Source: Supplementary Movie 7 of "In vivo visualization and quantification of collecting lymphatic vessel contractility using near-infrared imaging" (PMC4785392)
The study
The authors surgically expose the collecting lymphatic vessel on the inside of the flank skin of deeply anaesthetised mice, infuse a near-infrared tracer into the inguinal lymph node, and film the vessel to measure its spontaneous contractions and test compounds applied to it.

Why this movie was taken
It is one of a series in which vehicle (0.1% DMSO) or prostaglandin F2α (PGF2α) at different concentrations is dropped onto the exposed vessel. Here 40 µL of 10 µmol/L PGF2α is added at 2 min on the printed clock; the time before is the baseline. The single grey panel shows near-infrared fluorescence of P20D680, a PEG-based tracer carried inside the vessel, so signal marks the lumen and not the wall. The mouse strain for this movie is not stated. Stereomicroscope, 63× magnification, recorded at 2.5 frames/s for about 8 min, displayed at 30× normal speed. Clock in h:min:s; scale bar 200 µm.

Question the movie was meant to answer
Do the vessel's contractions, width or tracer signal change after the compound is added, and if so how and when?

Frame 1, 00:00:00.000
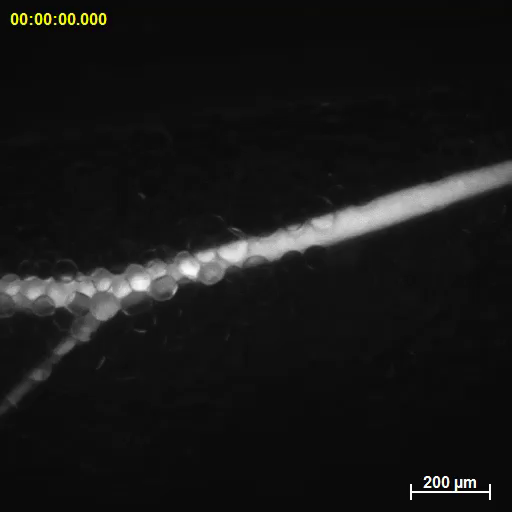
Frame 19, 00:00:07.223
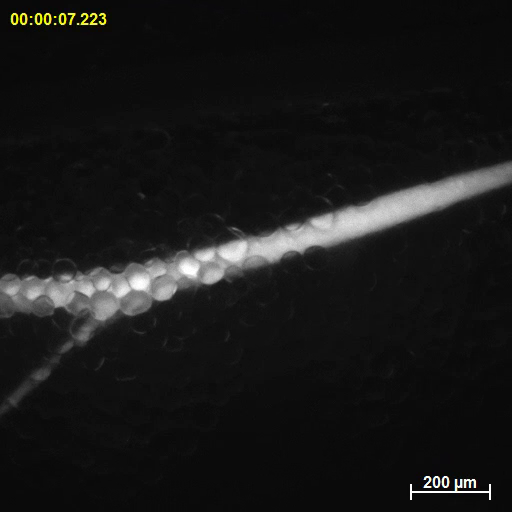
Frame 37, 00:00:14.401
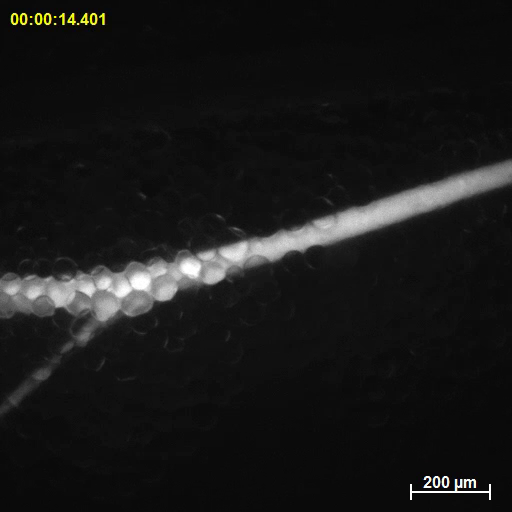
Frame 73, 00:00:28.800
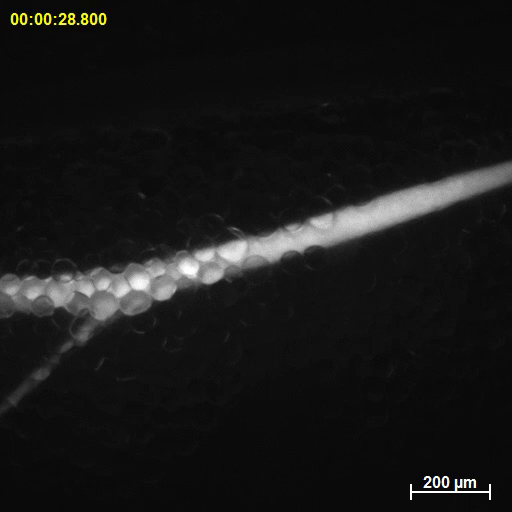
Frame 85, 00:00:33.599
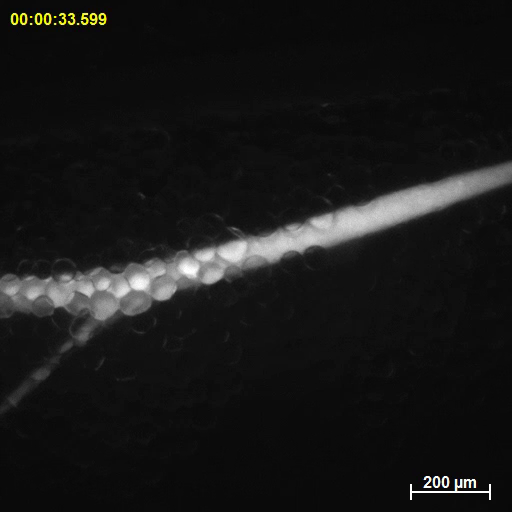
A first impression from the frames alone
The leading segment of each beat reverses after PGF2α while the lag stays near 1–2 s. Seen: the bare stretch narrows 1–2 s before the covered segment in all five untreated beats. The order first reverses near frame 370, varies for over a minute, and the junction side leads consistently from about frame 591. Known: published lymphatic conduction speeds cited in the notes would cross this field in about 0.1 s. Inference: a similar lag in both directions suggests the visible delay is mostly mechanical, with the later segment held open by displaced lymph until its own muscle wins. The reversal itself suggests a new pacemaker site or altered local filling. A lasting change of leading site is not mentioned in the background.

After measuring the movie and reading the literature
Lymph vessel's squeeze starts from the other end
In one filmed mouse lymph vessel, all 5 squeezes before a contracting drug narrowed the right part first, and all 15 squeezes from about two minutes after it narrowed the left, fat-covered part first; such switches are already known when pressure changes, and the cause here is untested.

A collecting lymphatic pumps by squeezing in waves, and the part that narrows first hints at where the beat began. The first reader saw that part change after PGF2a. The change is real in this movie, but it did not repeat: 0 of 3 testable movies show it, and no second 10 umol/L movie exists.

Before the drug the left, fat-covered part narrows 1.1-2.2 s after the bare right part in 5 of 5 beats. For the next ten beats the order is split, five each way. From frame 591 the left is first in 15 of 15. Cross-correlation gives the same signs in 5/5 and 15/15, and recovers known sub-frame shifts of this size. Width at the edge of the bare stretch reverses too, 5/5 and 15/15, so fat-cell optics are not the cause. The image shifts at the drop, but the old order returns three times afterwards.

The claim of a steady 1-2 s lag fails: late leads are only 0.5-0.9 s. A mechanical delay nevertheless has other support, because the later part swells while the earlier one empties, on the left before and on the right after.

Whether the starting site moved is untested. Against a simple travelling wave, most of the bare stretch narrows almost together, and the lag does not grow steadily along the vessel. Movies 5 and 6, one other vessel, are left-first in 32/33 and 39/39 beats. Movie 8, at 60 umol/L, is mixed before and after. Movie 9 is mixed and has no baseline beats. The Methods add that vessels got vehicle and then rising doses, on new regions, so this baseline may not be naive.

The paper, read in full, with Figures 1, 4 and 5 and the supplement, reports tone and rate from one trace per vessel and no leading end.

Direction switching is known. Pressure changes switch it in rat vessels (PMC12148206), and mouse vessels can start a beat from either end (PMC7600536). What remains new is one vessel in which a lasting switch follows an agonist. I rate this a new case of a known kind, with a quarter chance at most that PGF2a caused a lasting move of the starting site. Flow direction is unknown, so I do not call the waves retrograde or antegrade. The deciding test is calcium imaging at known pressure in several vessels.

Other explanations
1. Mechanical only: muscle fires nearly together and local filling or stiffness decides which part narrows first. For: reciprocal swelling, near-simultaneous bare stretch, non-monotonic lag. Against: left ahead by 1.4-2.8 s in four transition beats (373, 391, 413, 435). About 35%.
2. Spontaneous switching, or falling pressure after tracer infusion, coinciding with the drug. For: Movie 8 is mixed before drug; baseline signal was already falling; authors say infusion raises pressure. Against: 5/5 against 15/15 is clustered. About 25%, overlapping with a site move.
3. Drop, cold fluid (drug kept on ice), touch or refocus. For: 10-17 px shift. Against: old order returns at 451, 485 and 557; vehicle movie unchanged, but in another vessel. About 10%.
4. Earlier exposure: the authors always gave vehicle first and then rising doses on a vessel, with PBS flushes and new regions, so the baseline may not be drug-naive. Cannot be tested.
5. Adipocyte lensing. Against: FWHM at the edge of the bare stretch reverses, 5/5 and 15/15. Under 5%.

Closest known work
Nearest: PMC12148206 (opened, passages). Rat mesenteric vessels ex vivo; space-time maps show direction switching within a vessel when inflow or outflow pressure changes. Its abstract links outflow pressure to retrograde conduction, while its Figure 2 example is described as switching to antegrade. Same: direction switch in one vessel. Differs: pressure rather than an agonist, rat, ex vivo.
PMC7600536 (opened, passages). Mouse popliteal vessels: 92.6% of in vivo contractions start downstream; ex vivo at most two start sites, both ends seen in one vessel; 8-10 mm/s. Same: mouse, competing sites. Differs: no PGF2a.
PMC6041695 and PMC10692214: found, not opened.
Left as new: only the lasting switch following a topical agonist, in 1 vessel.

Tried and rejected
Relative-threshold width in the covered part: distorted by adipocytes, replaced by FWHM. Bulge-above-trend in transition beats: meaningless at 391 and 450, not used. Peak-intensity kymograph: did not settle flow direction. Valve search at the right edge: none clear. Movie 11 kymograph: no usable wave. Full 0.4 s frames: not available. Keyword null of a check: unreliable, replaced by reading the text.

